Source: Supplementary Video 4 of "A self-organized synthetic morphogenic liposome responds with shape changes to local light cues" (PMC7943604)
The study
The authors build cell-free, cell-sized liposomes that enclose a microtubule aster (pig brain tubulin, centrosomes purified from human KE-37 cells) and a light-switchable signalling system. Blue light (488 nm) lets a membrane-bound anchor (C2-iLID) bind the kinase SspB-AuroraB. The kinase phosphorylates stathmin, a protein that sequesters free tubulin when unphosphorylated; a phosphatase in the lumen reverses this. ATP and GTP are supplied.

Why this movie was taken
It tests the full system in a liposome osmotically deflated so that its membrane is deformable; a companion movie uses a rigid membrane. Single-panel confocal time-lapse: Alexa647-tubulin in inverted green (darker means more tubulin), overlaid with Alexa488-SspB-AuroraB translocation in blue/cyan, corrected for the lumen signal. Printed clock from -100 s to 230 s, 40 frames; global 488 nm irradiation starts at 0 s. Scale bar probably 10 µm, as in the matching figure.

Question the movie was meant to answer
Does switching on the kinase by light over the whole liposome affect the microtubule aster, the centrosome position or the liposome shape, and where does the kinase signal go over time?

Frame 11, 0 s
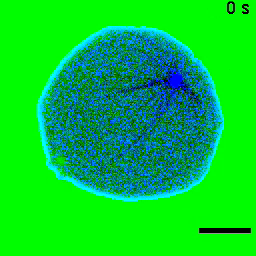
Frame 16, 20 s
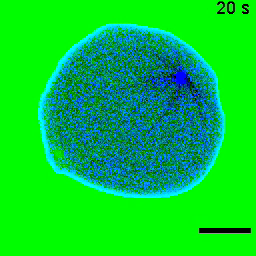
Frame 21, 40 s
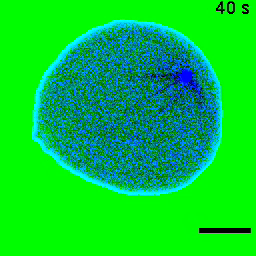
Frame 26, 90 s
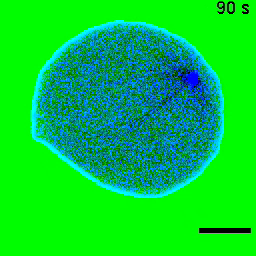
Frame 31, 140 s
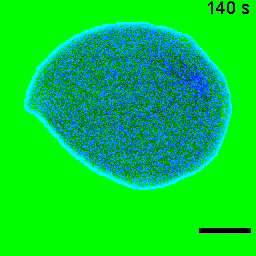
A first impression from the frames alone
Tip and centrosome turn the same way, but the tip gains on the centrosome and they lose exact opposition. By eye from the sheets, the tip turns about 75 degrees around the periphery and the centrosome about 40 degrees in the same sense. They are nearly 180 degrees apart at -40 s but only about 150 degrees apart by 230 s. This rules out simple rigid rotation in the plane. A bundle pushing obliquely on a fluid membrane should feel a sideways component that makes its end slide further, so a small misalignment could grow into directional travel (inference). That would be a motor-free way for a protrusion to migrate. The drift began in the dark, so light is not needed to start it.

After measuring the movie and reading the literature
Liposome tip outruns its centrosome while both turn
In a cell-sized liposome pushed out of shape by microtubules, the pointed tip moved round the edge about twice as fast as the centrosome, in the same direction, so the two stopped being exactly opposite; why is not known.

A microtubule aster in a soft liposome can push out a pointed tip opposite the centrosome. The first reader saw both turn the same way, the tip further, and proposed that oblique pushing makes a small misalignment grow, without light.

Missing tests come first. There is no 3D track, no membrane marker and no unlit control of this liposome. Cause is therefore untested.

The movement is real in the imaged plane. From -40 to 230 s the tip turned 75 degrees and the centrosome 40; separation fell from about 186 to 151 degrees. Another choice of centre gives the same loss. About 20 degrees had gone before the centrosome left focus, and the loss remained after refocusing. Tilt can still contribute.

Some checks went against an earlier reading of mine, that contents rotate together and only the tip slips. Two aster bundles turn like the centrosome; a third, wandering track turns somewhat faster. A vesicle near the tip has the same net turn as the centrosome from -40 to 36 s, but after light-on it gains on the centrosome and cannot be told from the tip. Local wall flow is therefore possible.

The proposed mechanism is not supported, nor firmly excluded. Straight-push geometry would return the tip towards the opposite pole. Tip speed does not rise with misalignment, but the block test is not significant. A bowed bundle or hand-over to a neighbouring bundle is my preferred guess, from the two-cornered tip and the closing left bundle.

The claim about light is too strong. The centrosome turned over three times faster after light-on, and lasting loss of opposition came after it. Light is not required in general, because Supplementary Video 1 right has no light system and its tip gains about 28 degrees.

The tip gains in 2 of 3 measured liposomes. In Supplementary Video 8 the centrosome moves more and opposition largely returns. By eye, Fig. 7c and the end of Supplementary Fig. 1f stay opposed. This is not a rule.

The paper plots both angles in Fig. 5i, calls the liposome 'reoriented', and reports protrusions moving with the centrosome elsewhere. What remains is a number for the lost opposition and one repeat. Literature searches found no closer match, but only one outside paper was opened.

Overall: a confirmed movement, already plotted, with an unproven cause.

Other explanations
(1) First reader's mechanism, a small misalignment that grows: about 12%. Straight-push geometry sends the tip back towards opposition, against its travel (a calculation, not a measured force). Speed against misalignment does not help it, but is not decisive: rho -0.51 with smoothed, autocorrelated points, rho -0.37, p 0.33 in nine 30-s blocks. A bowed bundle escapes the geometry.
(2) Out-of-plane tumbling: 25% as main cause of the loss. About 15 deg of tilt with both ends off-plane would suffice (inference). For: the centrosome leaves focus. Against: steady area, loss begins earlier and remains after refocusing.
(3) Pure in-plane rotation: excluded.
(4) Vesicle, tip and nearby wall flowing together: 25% for part of the slip; fits the vesicle gaining on the centrosome after 0 s.
(5) Light as a driver: cannot be excluded. The centrosome turns over three times faster after 0 s, and lasting separation loss follows light-on. Against as a requirement: Video 1 right has no light system. There is no unlit control of this liposome.
(6) Segmentation or display change at 0 s: under 5%.

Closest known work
PMC7943604 (opened; nearest): the same curves in Fig. 5i, 'reoriented', and coupled protrusion-centrosome movement. Left as new: only the number for the lost opposition and its repeat in Video 1 right. PMC12709404 (opened, keyword passages): simulated vesicles with active filaments whose tubes emerge and retract; no centrosome or opposition measure. Abstract only: PMC12078856 (microtubules in hybrid vesicles), PMC7348834 (centrosome centring review), PMC10911390 (aster positioning in fly explants).

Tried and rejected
Vesicle as a marker of whole-liposome rotation: net angles agree with the centrosome, but slopes after 0 s do not, so withdrawn as proof. Tip speed falling with misalignment: not significant in blocks, so weakened. 'Drift in the dark shows light is not needed': weakened by the faster turning after light-on. Curvature cross-correlation: lag 1 gave about -55 deg, lags 2 and 3 near zero, not used. Bundle picking at 35-90 px too noisy. First automatic track of Video 1 right swapped poles and was redone; 590-605 s unusable.

